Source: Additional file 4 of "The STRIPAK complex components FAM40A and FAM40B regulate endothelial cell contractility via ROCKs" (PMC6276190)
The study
The authors use siRNA to deplete FAM40A, FAM40B or CCM3, components of the STRIPAK protein complex, in cultured human umbilical vein endothelial cells (HUVECs), and examine the actin cytoskeleton, cell junctions, permeability and behaviour in an in vitro angiogenesis (loop formation) assay.

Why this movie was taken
It is one of six time-lapse movies of the loop assay (control, FAM40A or FAM40B siRNA, each with or without the ROCK inhibitor Y-27632). By its caption this one is FAM40A siRNA, without inhibitor; which of the two FAM40A siRNAs was used is not stated, and the frames shown carry no label to confirm the treatment. Cells were seeded onto a layer of Matrigel 48 h after transfection. Single-panel phase contrast, no fluorescent marker, 4× or 10× objective. Filming began 1 h after seeding, one frame per 30 min for 24 h (49 frames). No scale bar or clock is visible in the frames shown.

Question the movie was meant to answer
How do endothelial cells treated with FAM40A siRNA move, change shape and arrange themselves on Matrigel over a day?

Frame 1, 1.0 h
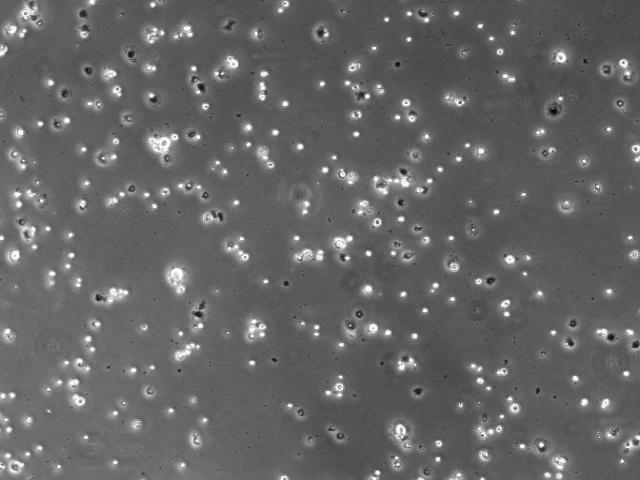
These are human umbilical vein endothelial cells settling on Matrigel, a soft laminin- and collagen IV-rich gel. Endothelial cells on this matrix normally attach through integrins, extend actin-driven protrusions, and pull on the gel and each other with ROCK-regulated actomyosin. VE-cadherin junctions hold neighbours together, and over hours the cells line up into cords enclosing open loops. FAM40A (STRIP1) belongs to STRIPAK, a complex that joins the phosphatase PP2A to kinases of the GCKIII family and their partner CCM3 (PMC5201024). The caption says FAM40A was targeted by siRNA, so the movie tests whether cells short of it can still spread, connect and balance tension; knockdown cannot be judged from these images.

One hour after seeding, most cells are still round, their thick bodies giving bright phase halos, and I see no clear long protrusions or cords. They lie singly or in small clumps and short rows, which probably reflect uneven settling or incomplete dissociation as much as active adhesion. The darker bodies could be cells beginning to flatten, cells at another focal depth, or dead cells and debris. In the control movie's first frame dark, flattening bodies are nearly twice as common (about 400 against 220) and haloed round ones fewer. These cells therefore start behind or sparser, perhaps because they spread poorly, perhaps because fewer viable cells were seeded.

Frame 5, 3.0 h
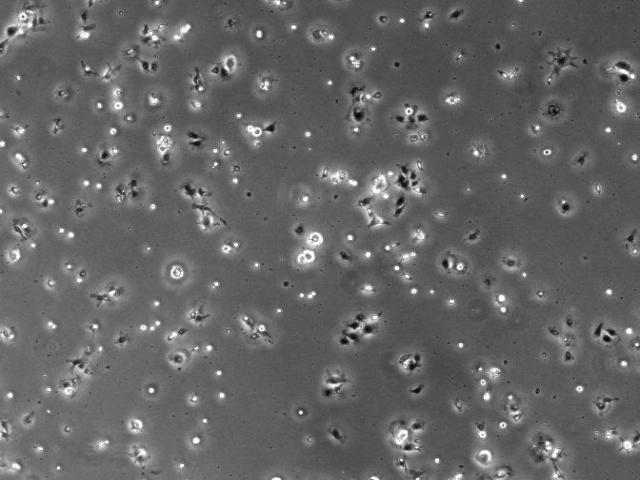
The endothelial cells have gripped the Matrigel and moved from settling to spreading and probing. Many rounded bodies have lost their bright halos and become thinner, darker and angular, the change expected as integrin adhesions form and actin pushes the edge outward. Flattening is under way by 1.5 h, and pointed processes become common from about 2 h. In one small group, a long thin process appears by 2.5 h. Other cells have concave edges between their points, suggesting actomyosin tension between anchored tips.

Neighbours now form compact groups, perhaps through early junctions and traction on the gel, and near the centre some begin to line up around a small open space, but no cords yet bridge the wide gaps. Progress is uneven: many small bodies stay round, and one spiky clump near the centre-left pulled back into a rounded form between 2.5 and 3 h, so protrusion is reversible. Attachment and protrusion clearly proceed here. In the control movie, however, chains already join many groups at 3 h, so this field lags; fewer spread cells could explain that as well as FAM40A loss.

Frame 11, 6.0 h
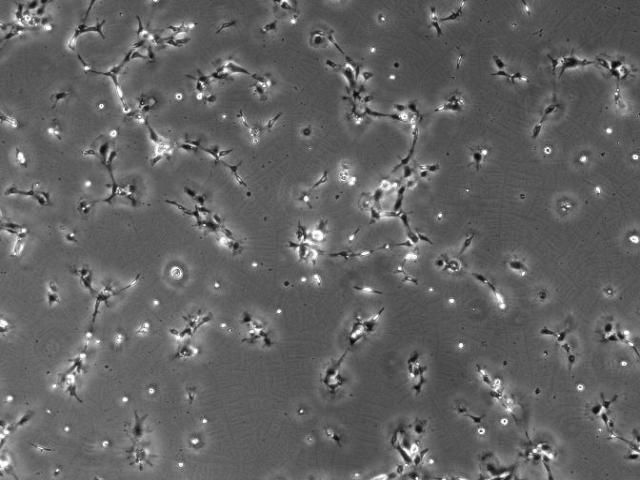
The endothelial cells are now linking into cords, turning separate clumps into the start of a network. Connection begins with reaching: in one pair of groups left of centre, a thin process bridges the gap between 4 and 4.5 h while the clumps barely move, then persists as a straight strand, as expected of a link under tension. Below them, two groups extend toward each other and join by about 5 h into a three-armed junction. Linking speeds up after 5 h, when chains join across the upper left and the upper-centre clump connects down to the central cluster. That cluster already holds a small open space, formed from about 3.5 h by cells lining up around it rather than by distant processes meeting. VE-cadherin contacts probably hold these links, with actomyosin tightening them.

Faint ripples in the gel by 6 h may be traction wrinkles, which could guide neighbours toward one another. Participation remains uneven: the clump that rounded up by 3 h is still a haloed ball, and many chains end freely. The treated population can therefore reach and connect, but more slowly than the control field, where most cells already belong to one network with several closed loops at 6 h.

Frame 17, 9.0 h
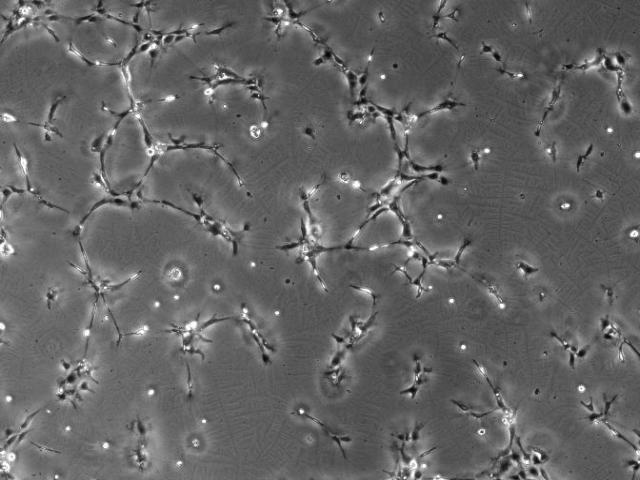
The endothelial cells have moved from making links to closing and tightening loops. On the left, a cell chain joins the upper cord by about 7 h, then a thin process from the bright node reaches the lower group around 7.5–8 h, sealing the ring. The ring's angular sides smooth into slim, curved cords by 9 h, consistent with cells elongating along their neighbours while actomyosin takes up slack. The lower group also joins the clump to its right by about 8–8.5 h, and its downward arm meets one extending from below by 9 h.

Loops also remodel. In the centre, the small space seen at 6 h narrows into a thicker cord, while a new oblique strand bounds a triangular space beneath it from about 7 h. Junctions probably slide and merge under uneven tension. The treated cells can therefore close loops, but the right side stays fragmented, perhaps because cells are sparser there.

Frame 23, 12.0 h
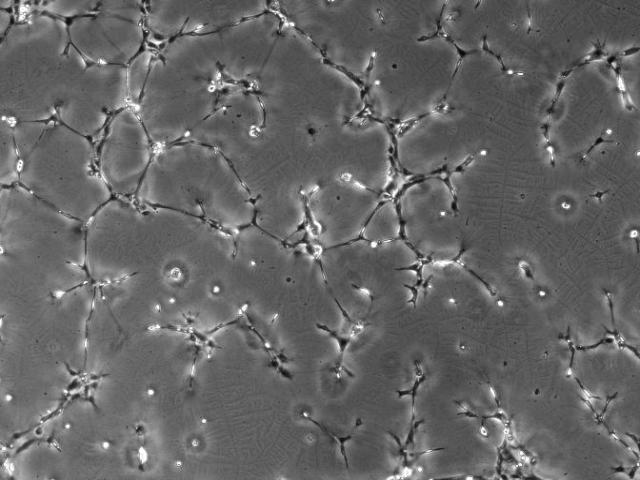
The cells are now joining local loops into one larger network, while tension tests which links survive. A thin process connects the left cord to the central clump by about 10.5 h and persists as a three-way junction. The upper cord also spans to the upper-centre clump by about 11 h. New loops close too: the bright node's long arm meets the lower cord by 12 h, and the left-edge cells reach the ring by 10.5 h and its lower arm by 12 h.

Not every link holds. The lower three-armed group is joined to its right-hand neighbour at 10 h, but the bridge parts by 10.5 h; the neighbour's end pulls back, leaving a fading strand. Contraction probably exceeded the strength of that junction or its gel anchorage. Meanwhile the centre's triangular space shrinks, and a process from the central clump reaches the group below by about 11.5 h. Fragments on the right lengthen and join locally but remain separate from the main network.

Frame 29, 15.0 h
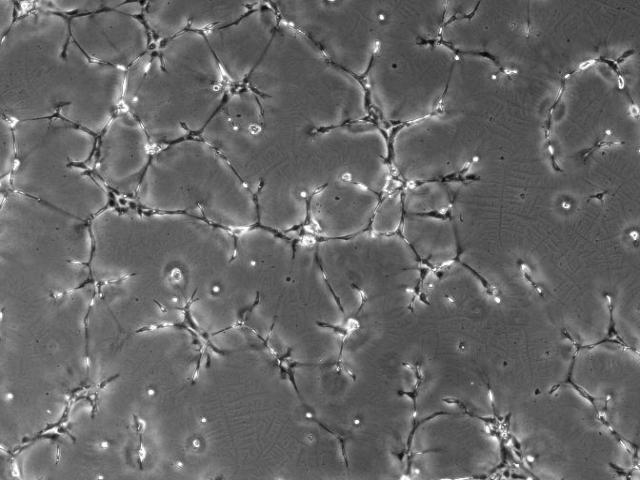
The network is now absorbing its leftover fragments and subdividing large spaces. The clump stranded inside the upper-left loop joins the cells below it by about 12.5 h. Already tethered by a thin process to the upper-centre end of the cord, it gains a second strand to that cord by 14–15 h. Its spoke-like arms split that space, as expected when a node pulls on several anchors.

Right of the centre, a hanging branch reaches the lower group at about 13 h, closing a loop. Its cell body then shifts inward, leaving a thin strand, while a new crosslink runs to the main cord, so links here are rerouted under tension. An arm from the upper-centre node also reaches and takes in a lone dark body by about 13.5 h.

Below, the bridge lost at 10.5 h has not been rebuilt: its faint remnant keeps fading, although the neighbour's arm has regrown almost to the remnant's end by 15 h. The chain to that neighbour's right sends a fine bridge to the node under the centre by about 14 h and links to a small fragment beneath it by 15 h. Meanwhile the central clump compacts, probably through contraction, and its downward strand looks tenuous at its ends. The far right remains unconnected.

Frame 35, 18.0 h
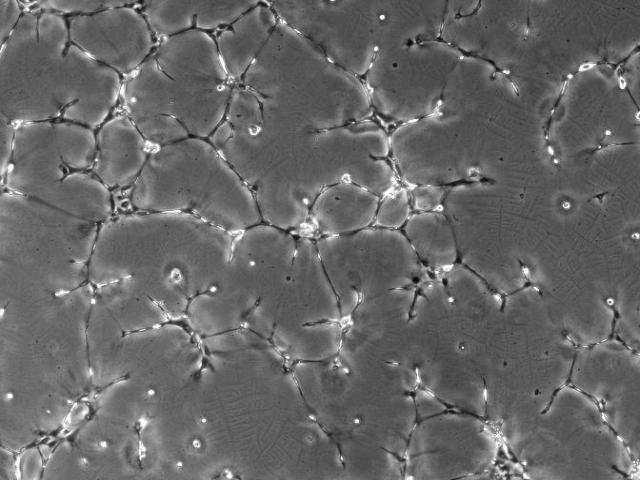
The network is now consolidating more than expanding: its main framework persists while cells complete small loops and reinforce weak links. Above the central clump, two hanging chains meet through a still-rounded cell by about 16 h, and the new loop smooths into a curve. To its right, the crosslinking cells close a smaller ring by about 16–16.5 h.

Central strands that looked tenuous have held. The downward strand joins the lower node more firmly, while the fine bridge from that node to the chain on its left thickens by 18 h, probably as cells extend or migrate along it. That ties the lower-left chain into the main network. The large space between them stays almost open at its far corner: the neighbour's arm touches the old bridge's faint remnant by about 16 h, but no cells thicken it.

Growth continues at the edge, where the right-hand branch reaches an isolated fragment by about 17–17.5 h. Conversely, the slender link toward the upper-right group thins to a faint line by 18 h, perhaps overstretched. The spoked upper-left node slims, suggesting its cells are redistributing into its arms.

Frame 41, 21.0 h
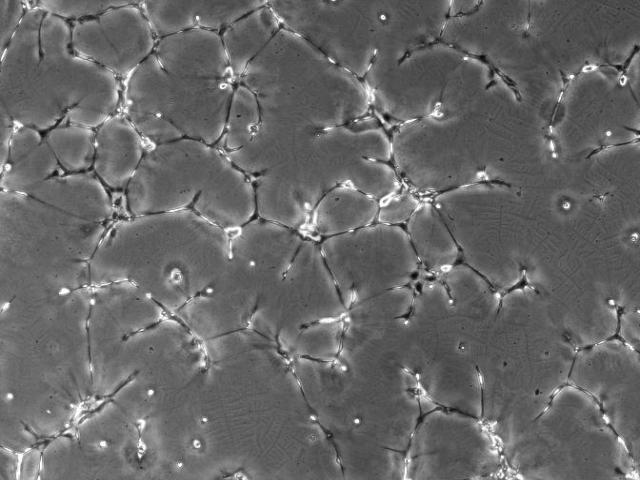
The network is now trading small loops for larger ones: contraction probably closes tight rings while thin processes span wide gaps. To the right of the central clump, the smaller ring completed by 16.5 h is open at 19 h, fills in between 19.5 and 20.5 h, and is a compact node by 21 h. The cord below it swings toward that node and straightens, consistent with actomyosin zipping neighbouring cords together along their junctions. In the lower-left clump, another small space also closes.

New links still form. By about 19.5 h, a fine process joins the node below the central clump to the group on its right, enclosing a broad space; it persists but stays thin, so probably only one or two cells bear it. A small ring at the left closes by about 20.5–21 h.

One link fails as soon as it is made. A second arm of the lower-left neighbour grows toward the three-armed group's own outstretched arm and meets it at 20.5 h, but by 21 h they have parted, and the cell at the break has rounded up. That suggests a young contact giving way under tension. Late in the assay, these treated cells therefore still protrude and contract. The far-right fragments remain separate.

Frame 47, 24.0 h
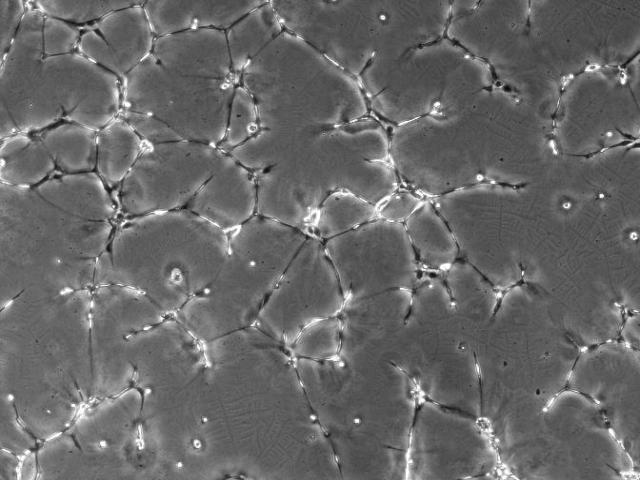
The cells are still building at the end of the assay, mostly by bridging gaps between free ends and existing cords. The clearest case is the arm hanging from the central clump: it lengthens after 22 h while a branch of the group below reaches up, and they meet by about 23.5 h. The cord is straight by 24 h, consistent with tension along it. Beside it, a formerly free arm joins the lower junction, closing a smaller loop by 24 h.

The lower-left arms that parted at 21 h are linked again by 21.5–22 h through a thin strand that holds, so rupture can be repaired within an hour. At the upper left, the chain carrying a rounded cell meets a process from the cord at 21.5 h, closing a small loop. At the left edge, a cord is rerouted into its neighbouring group, while a tight node space narrows to a slit and fills in by about 24 h, probably through contraction.

Not all bridges last: the upper-centre node gains a new fine link to the upper-right group at 22.5–23 h, but it is lost by 24 h. The far-right cells close their own loop edge from about 22 h but stay separate. The control field by now is packed with closed loops; these treated cells form and remodel loops throughout, yet hold far fewer.

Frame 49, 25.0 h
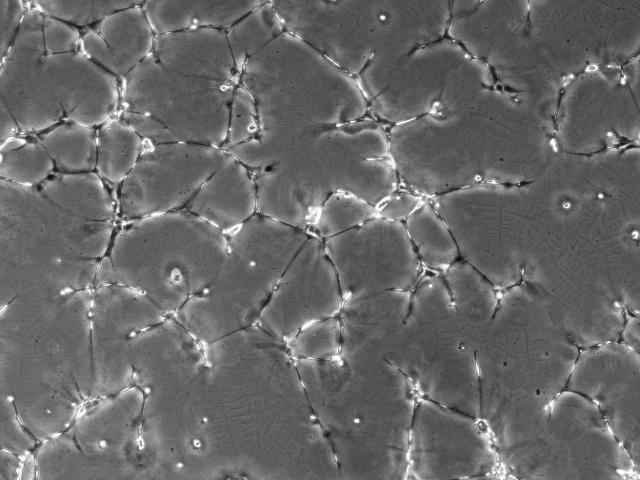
The network holds its layout over the last hour of filming, while individual cells keep redistributing along it. The two loops closed beneath the central clump by 24 h remain intact, so those late contacts were more than brief touches. No major cord clearly breaks and no wide gap is newly bridged.

The clearest movement is on the left, where the dark cell below the main node slides or elongates down its cord, thickening and straightening the link toward the chain beneath. A dark cell body also shifts outward along the left-edge cord. Both suggest that endothelial cells migrate along their neighbours, probably keeping junctions while renewing their grip on the gel.

Free tips still probe: the right-hand branch lengthens slightly, and the end of the upper-right group spreads into pointed processes. The far-right loop stays separate. These treated cells thus end with a connected but incomplete network, whereas the control network of the same series fills its field; a sparser start here keeps that gap from being assigned to FAM40A loss alone.

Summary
Endothelial cells build this network by reaching across Matrigel, joining neighbours and pulling the links tight. In other work these steps depend on integrin grip, actin protrusion, VE-cadherin junctions and ROCK-regulated actomyosin; none is labelled here. At 1 h the cells were mostly round. By 3 h many had flattened and put out pointed processes, and by 3.5 h one central group ringed a small space. Cords appeared from about 4.5 h, and by 6 h they linked clumps. Loops closed on the left by 7–9 h, then merged into a larger network between 10 and 15 h as stranded groups were absorbed. Tension also tested the links: one lower bridge parted at 10.5 h and was never rebuilt in place. A second link between the same groups formed at 20.5 h, parted at 21 h and held from 21.5–22 h. From 16 h the framework mostly held while cells smoothed cords, collapsed some tight spaces and bridged gaps. Two loops beneath the central clump closed by 24 h and remained at 25 h. Far-right groups stayed separate from the main network.

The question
The movie answers the descriptive question clearly: these cells spread, elongate, connect, contract and form a lasting but incomplete network. The 1 h and 6 h frames show rounded cells becoming branched chains; 15 h shows a connected network; 21 h and 25 h show continued remodelling with free ends and separate groups. Beside the control movie, this field is slower and sparser: at 6 h it has almost no closed loops against roughly 10–15, and at 24 h about a dozen against more than 50. Poor spreading could contribute, since FAM40A depletion reduced spreading in PC3 cancer cells (PMC3201212). The cause is not settled. The control already has about twice as many dark, flattening bodies at 1 h, so fewer attached or viable cells could explain much of the difference. There is one field per condition, and knockdown is unverified. The companion FAM40A siRNA movie with Y-27632 forms many loops, but it too starts denser.

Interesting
1. The two lower-left groups broke a link twice with different outcomes. After 10.5 h the old strand only faded, although an arm regrew to its end; after 21 h the gap was repaired within an hour. Perhaps repair needs a living cell at both ends. The breaks and repair are fairly certain; the mechanism is not. Image VE-cadherin and F-actin live, cut cords by laser, and compare repair times with and without Y-27632.

2. Some small loops filled in, including one right of the central clump between 19 and 21 h, while others lasted, such as the left ring from 8 h to 25 h. Contraction may collapse the tightest spaces. The closure is clear, the cause a guess. Track loop area against fate, with traction-force imaging, in control and depleted cells.

3. Several branches stay free-ended for hours, such as the upper-centre node's left arm from 15 to 25 h, while nearly all control cells join one network. Their tips may be anchored in the gel without a partner within reach. Persistence is fairly certain, anchorage speculative. Label adhesions, track gel beads, and match cell density in control and depleted cultures.

